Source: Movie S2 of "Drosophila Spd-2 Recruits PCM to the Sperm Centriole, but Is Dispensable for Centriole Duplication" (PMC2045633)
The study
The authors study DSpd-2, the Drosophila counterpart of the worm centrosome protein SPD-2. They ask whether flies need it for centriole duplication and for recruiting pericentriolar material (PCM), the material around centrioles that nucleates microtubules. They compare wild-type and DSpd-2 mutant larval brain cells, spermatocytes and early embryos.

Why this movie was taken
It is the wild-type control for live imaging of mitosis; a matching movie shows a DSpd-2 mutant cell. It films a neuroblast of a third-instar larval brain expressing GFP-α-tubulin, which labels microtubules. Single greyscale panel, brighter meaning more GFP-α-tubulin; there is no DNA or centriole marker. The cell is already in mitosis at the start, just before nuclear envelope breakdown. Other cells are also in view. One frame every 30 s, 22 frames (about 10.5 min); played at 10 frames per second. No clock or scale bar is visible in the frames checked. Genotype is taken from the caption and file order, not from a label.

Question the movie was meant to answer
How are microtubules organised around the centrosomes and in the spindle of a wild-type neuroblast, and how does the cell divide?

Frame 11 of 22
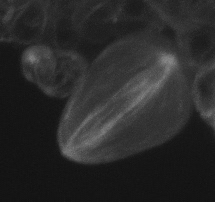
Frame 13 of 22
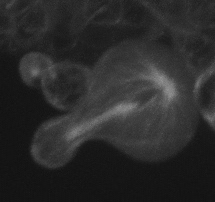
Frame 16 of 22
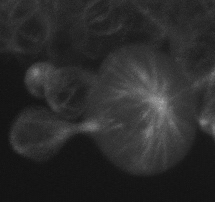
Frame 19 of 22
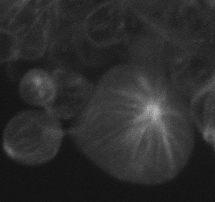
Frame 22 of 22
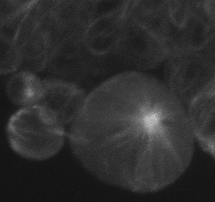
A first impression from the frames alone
Retained aster spreads into a bar or crescent across the division axis, sheds separate bundles, then re-condenses into one compact core. Seen: the aster is a compact spot at frame 11, a wide crescent roughly perpendicular to the spindle at frames 12-14, then a ragged focus with discrete bright patches lying away from it in frames 14-16, and a tight core by frames 18-20. Inference: the PCM may be stretched by cortical pulling at mitotic exit, or the mother and daughter centrioles may be disengaging, with one carrying residual microtubules off before losing its PCM. Microtubules wrapping the reforming nucleus could produce the same crescent and patches. The spread-then-refocus sequence is not explained by simple maintenance of one aster.

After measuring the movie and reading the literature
Stem cell's aster flattens, then rounds up again
As one fly neural stem cell finishes dividing, the microtubule star it keeps spreads for about two minutes into a bar across the division axis and then grows back into a compact, bright core, without visibly shedding pieces.

When a fly neuroblast divides, its large daughter keeps one centrosome that stays active as a microtubule organiser into interphase. The first reader saw the retained aster spread sideways, shed pieces and re-condense. The spread is present in 2 of 2 cells and the recovery in the 1 cell filmed long enough. The shedding is not supported. The cause cannot be tested, because only tubulin is labelled.

In wild type the aster is 2.3 um wide before spindle assembly, 4.6 um at frame 15 and 2.3 um again by frame 20. Absolute widths change with threshold, but the rise and fall hold at all four tried. The bar lies 81-82 degrees from the division axis in frames 12-14, and 68 degrees at frame 15. The core loses about half its signal by frame 15 and regains it, while total aster signal rises by about three quarters, so the ending includes regrowth. The movies are full-depth projections with no clipping or repeated frames.

The bright patches remain joined to the core: the dimmest point between them is 94-110 grey levels, against 55-63 in cytoplasm, in all six measurements. The same test finds the separate midzone bundle (56-72) and added gaps of 4-6 pixels (62-64). Very narrow gaps or overlap in depth could still escape it.

The DSpd-2 mutant forms the same bar, reaching 6.0 um. By clock time this looks like a failure to recover, but by furrow width its last frames fall between wild-type frames 15 and 16, around the wild-type peak. The mutant movie then stops. A DSpd-2 effect on spreading or recovery is therefore a weak hint from one cell each.

The likeliest cause is late-mitotic centrosome flattening, known in worms and reported in Ascaris, clams and sea urchins, where microtubule pulling deforms PCM. Against it, Cnn flaring is reported as largely absent in mitotic brain cells, and microtubules splaying round telophase chromatin or a new nucleus remain a serious rival. Centriole disengagement is reported around telophase, but no second aster emerges.

The source paper's passages I read do not discuss the sequence. Its wild-type stills skip the bar, while its mutant stills at 7:30 and 10:00 show it without comment. What is left as new is the same shape in fly neuroblasts, followed in one cell by regrowth rather than dispersal. PCM, centriole and envelope markers filmed through cytokinesis in many wild-type and mutant cells would settle it.

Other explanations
1. Microtubules splayed round telophase chromatin or the reforming nucleus, PCM staying round (0.35). For: the concave side faces the midzone side where chromatin should be, and beaded bundles fan that way. Against: the brightest material itself becomes a bar, with astral microtubules also fanning behind it. No DNA or envelope marker and no nuclear shadow seen, so untested and not excluded.
2. Centriole disengagement into two foci as main cause (0.10). For: neuroblast centrioles seem to lose their orthogonal arrangement in telophase; the core splits in two at single thresholds in f14 and f21. Against: the splits do not persist, no second aster leaves, and 4-6 um is far larger than a centriole pair (inference). Untested without a centriole marker.
3. PCM rupture into microtubule-bearing packets as in worms (under 0.05). Against: 0 of 6 patch measurements show a gap, by a test that finds known and added gaps. 
4. Focus, bleaching or saturation (under 0.05). Against: full-depth projections, rising signal, no clipping; repeats in a second cell.

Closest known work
Nearest, PMC13643532 (opened): the C. elegans posterior centrosome flattens after metaphase by microtubule pulling; it cites Ascaris, Spisula and sea urchins. Same: bar-like spread at mitotic exit. Differs: PCM label, other organism, and that PCM then disperses. Left as new: the same shape in fly neuroblast asters (2 of 2 cells), followed by regrowth to a compact core (1 of 1).
PMC5829501 (opened): pulling and PP2A disassemble worm PCM.
PMC6684319 (opened): worm PCM ruptures into microtubule-bearing packets; ours show no gap.
PMC7147112 (abstract only): PCM weakens at anaphase onset.
PMC10074082 (opened): neuroblast daughter centrosome retains PCM and nucleation; passages read do not describe flattening.
PMC7433902 (opened): neuroblast centrioles in telophase; the centriole rival.
PMC4175739 (opened): has videos of WT and dspd-2 neuroblasts where this could be checked; I could not view them.
PMC4533225 (opened): Cnn flaring largely absent in mitotic brain cells.

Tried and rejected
Detached bundles: rejected by the ridge-path test, now with controls; sub-2 px gaps and overlap in depth remain untested. Focus, bleaching, saturation: rejected. Pure gathering of spread signal: rejected, as the total also rises. Two separating asters: none persists. 
Mutant-versus-wild-type difference: lowered after staging by furrow width. Furrow widths are rough because neighbouring cells touch the wild-type daughter and tissue touches the mutant one. Mutant width does exceed wild-type maximum at all four thresholds, but n = 1 each.
Shape moments in f9-11 and mutant f12-22 not used: the spindle merges with the pole. 
Ten searches found no text on telophase aster flattening in fly neuroblasts; older papers are often outside the open set, so this is weak evidence of absence.

